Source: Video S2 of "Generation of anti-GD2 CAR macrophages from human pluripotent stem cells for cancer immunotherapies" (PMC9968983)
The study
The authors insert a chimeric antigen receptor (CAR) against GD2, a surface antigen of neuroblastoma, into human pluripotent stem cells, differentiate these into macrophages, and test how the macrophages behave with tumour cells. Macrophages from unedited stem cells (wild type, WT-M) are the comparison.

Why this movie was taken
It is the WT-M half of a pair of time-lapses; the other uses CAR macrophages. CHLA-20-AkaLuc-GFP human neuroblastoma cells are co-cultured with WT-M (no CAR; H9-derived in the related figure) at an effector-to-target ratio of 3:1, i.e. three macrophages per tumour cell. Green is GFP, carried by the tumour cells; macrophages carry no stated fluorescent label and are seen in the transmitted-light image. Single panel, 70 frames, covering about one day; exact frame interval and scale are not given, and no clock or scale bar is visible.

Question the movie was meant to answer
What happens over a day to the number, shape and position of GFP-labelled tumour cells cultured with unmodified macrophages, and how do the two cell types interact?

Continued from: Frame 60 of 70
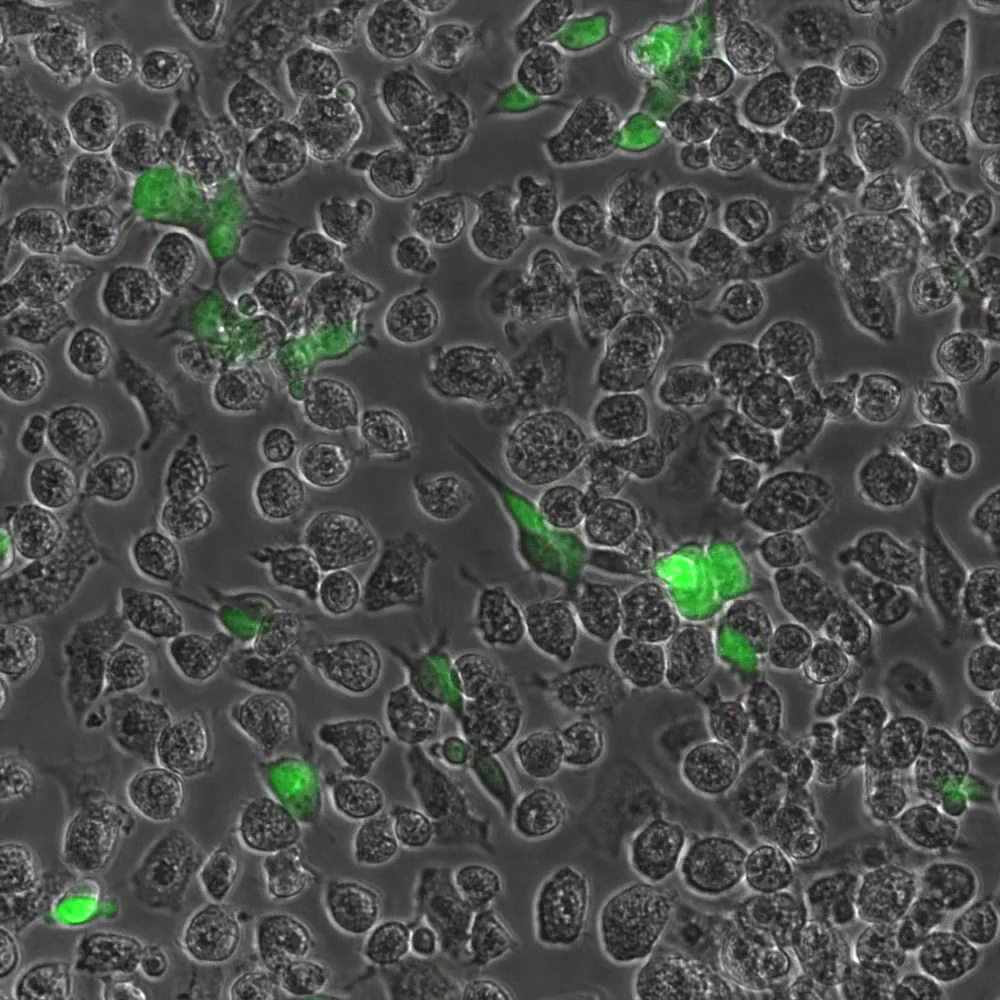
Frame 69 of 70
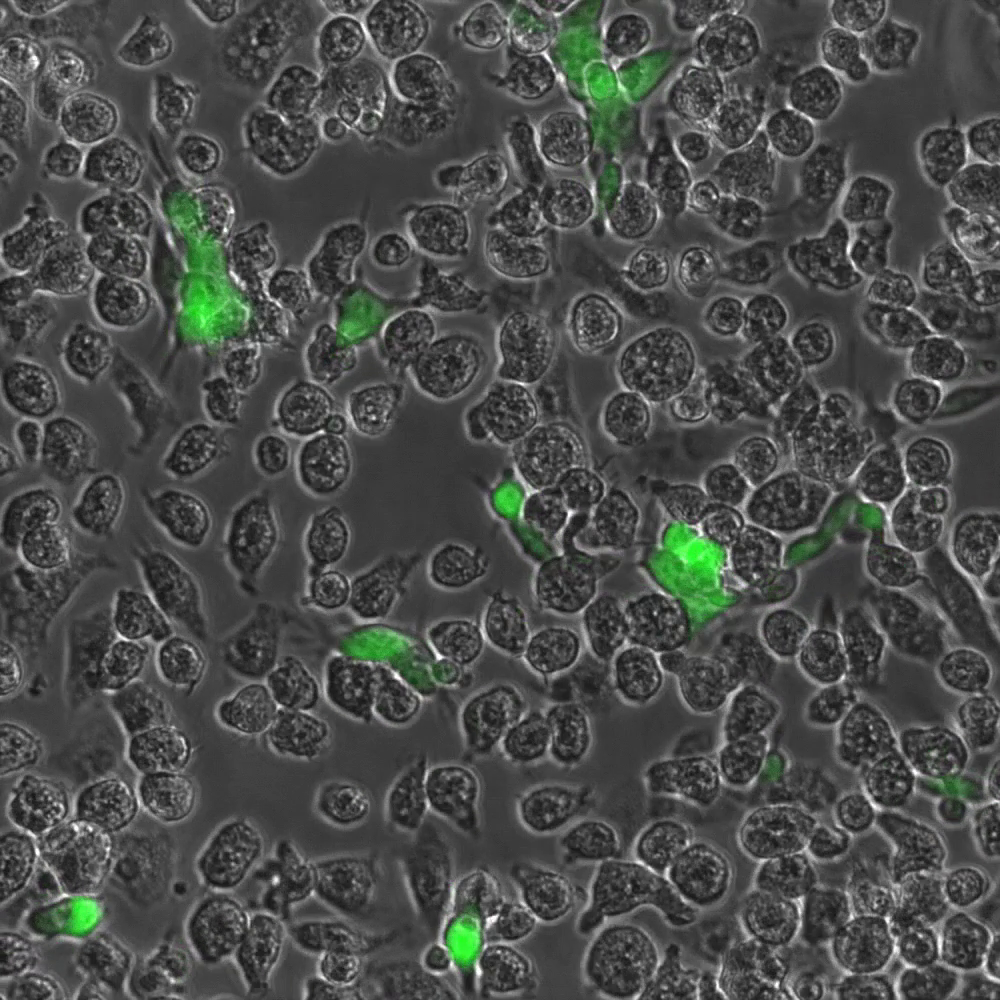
The neuroblastoma cells stay adherent, motile and contractile to the end of the day. The intense cluster flattens and stretches into a long band reaching toward neighbours on both sides, then shortens within two frames into an angular patch, leaving tapered cells flanking it. Protrusion followed by actomyosin contraction against cell-cell and substrate adhesions would explain that fast recoil. The loosened opposite patch regathers, and separate cells in the upper group join into a branched one. A teardrop-shaped tumour cell crosses roughly four macrophage diameters, more than one per frame at its quickest, before rounding beside other macrophages. At the crowded edge, where only faint GFP lay over macrophages, a compact GFP-positive cell shows again, so that tumour pair was probably not eaten.

The best candidate for loss is the small cell left beside the cluster: it thins to a dim spindle, probably reappears as a brighter round bead, then loses more than half its GFP signal in one frame as it comes to lie between macrophages. Death and uptake are possible; so is rounding partly under a macrophage. Another bead persists beside a living tumour cell.

Innate recognition may remove occasional cells, but frequent contact with unmodified macrophages has not cleared this population. Shifting borders and aggregation still prevent a reliable count.

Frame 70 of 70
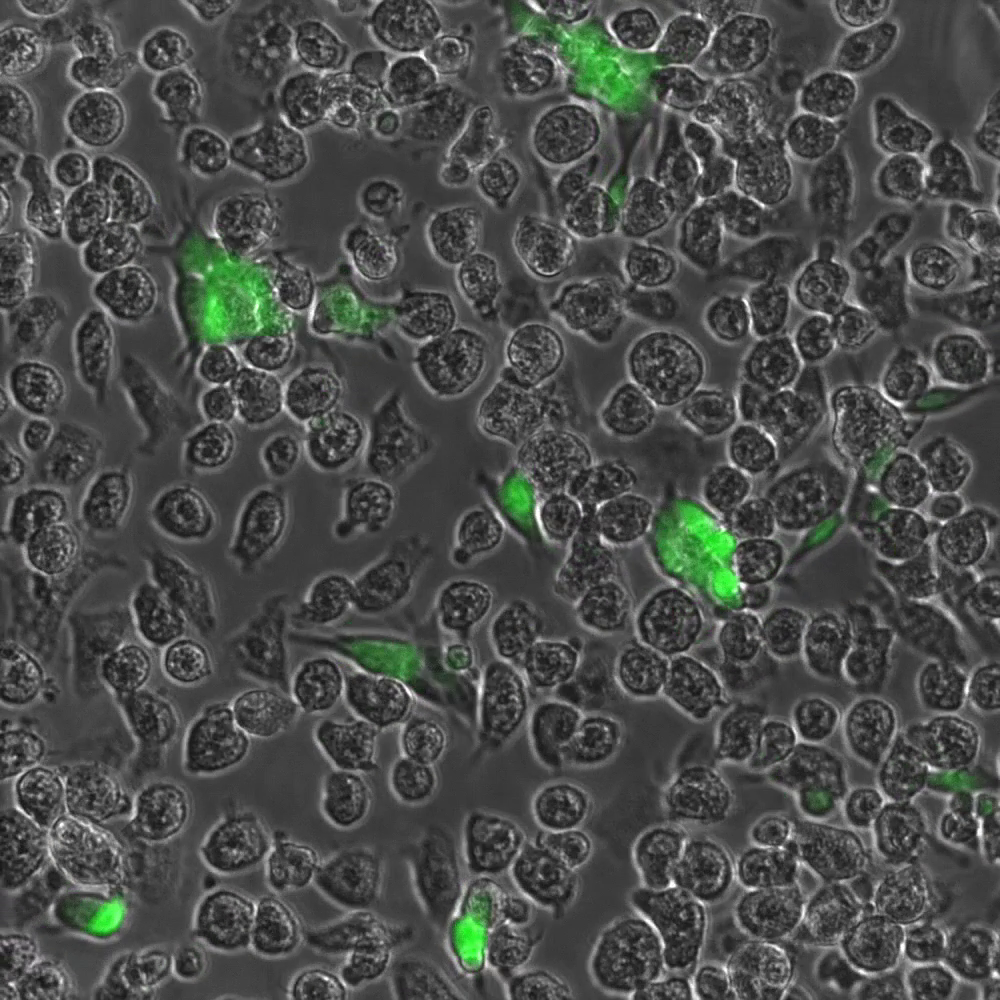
The neuroblastoma cells end the day alive and still remodelling beside unmodified macrophages. In this last step, the cell below the central gap draws out a long, fine process, while a nearby round body and its tail give way to one tapered cell. The cluster among the crowded macrophages turns from angular to oval with a brighter rounded lobe, and the opposite patch broadens with thin fibres at its edge, as if protrusion and actomyosin contraction were still competing.

The best remaining uptake candidate is the dim, fading round GFP-positive body, which now lies at the edge of a macrophage outline. Engulfment of a dying cell or fragment would fit, but one body lying over the other would look the same.

Over the day, innate recognition permitted frequent contact and perhaps occasional removal, without visibly clearing the tumour cells. In the paired movie, taken to be the CAR-macrophage half, the field starts with fewer GFP-positive cells and has essentially none left by about three-fifths of the way through. Persistence is therefore not simply what any such macrophage dish does, and CAR recognition of GD2 is the likely difference.

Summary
Unmodified macrophages carry no CAR for GD2, so only innate recognition, such as "eat me" signals outweighing CD47, could make them engulf neuroblastoma cells. The movie shows contact throughout but little proven killing. At 70 frames per day, a frame is roughly 20 minutes, so the times are approximate.

At the start, most GFP-positive tumour cells are small and round, probably freshly plated. By frame 17 (about 6 h) many have become spindles threading between macrophages, with one intense aggregate. Through frame 42 (about 14 h) aggregates repeatedly contract and respread, consistent with actomyosin tension working against adhesion; this argues that rounding was usually not death. Even a sphere that stayed round until about frame 35 then spread. By frame 60 (about 20 h) one cluster has travelled between three and four macrophage diameters in nine frames. At frame 70 a few large patches and scattered tapered cells remain adherent. Separate GFP-positive bodies become fewer, but total GFP signal holds over the second half, so fewer bodies mostly means larger groups.

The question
This movie answers the question well for shape and position and partly for number. Tumour cells attach, elongate, cluster, contract and migrate among macrophages (frames 17, 42, 60 and 70). Separate GFP-positive bodies go from about 33 at frame 1 to just over 40 around frames 8–17, then to about 13 at frame 70. From frame 30, once the background haze has gone, to frame 70, GFP-positive area falls by only about 15% and summed GFP brightness is nearly unchanged. That argues against large net loss, although aggregation and movement out of view mean that cells cannot be counted and proliferation cannot be separated from survival. Macrophages touch and probe tumour cells, but no engulfment is followed from start to finish. Several lookalikes resolve as living cells that let go or re-emerge (frames 33–40 and 54–60); the dim body at a macrophage edge at frame 70 is the best remaining candidate.

The paired movie, taken from file order to be the CAR-macrophage half, is the useful comparison. It starts with fewer GFP-positive bodies (about 21) and has none detectable by about frame 42, when about 26 persist here. GFP loss alone does not show how the cells died, and the unequal start limits a rate comparison, but the contrast supports CAR-dependent clearance.

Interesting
First, tumour cells increasingly occupy contractile clusters while small isolated bodies become scarce: large patches hold under a tenth of the GFP-positive area at frame 1 and roughly two thirds at the end. Clustering might shield cells from engulfment, or single cells might simply join clusters. I am confident of the pattern, but not of protection. Nuclear-labelled tracking, a tumour-only control and ROCK or cadherin inhibition would help.

Second, a few round GFP-positive beads lose half or more of their signal beside macrophages (frames 42–51 and 67–70), while a nearby living cell does not dim in the same way. Macrophages may engulf dying cells, with GFP dimming in acidic phagosomes; fragments could also leak GFP or slip beneath a macrophage. Confidence is moderate for fading and low for uptake. Confocal imaging with a macrophage membrane label, a pH-sensitive tumour dye and annexin V would test this. CD47 blockade should be tried with and without anti-GD2 antibody, because in mouse neuroblastoma models blockade alone did not raise uptake but added to the antibody's effect (PMC13712761).

Third, flat, elongated cells without obvious GFP seem commoner late (frames 60–70). Macrophages may be spreading or polarising, or tumour cells may have lost GFP, which would make GFP underreport survival. Confidence is moderate for the shape change and low for identity. CD14 or CD68 with GD2 staining, plus macrophage-only cultures, would distinguish these.

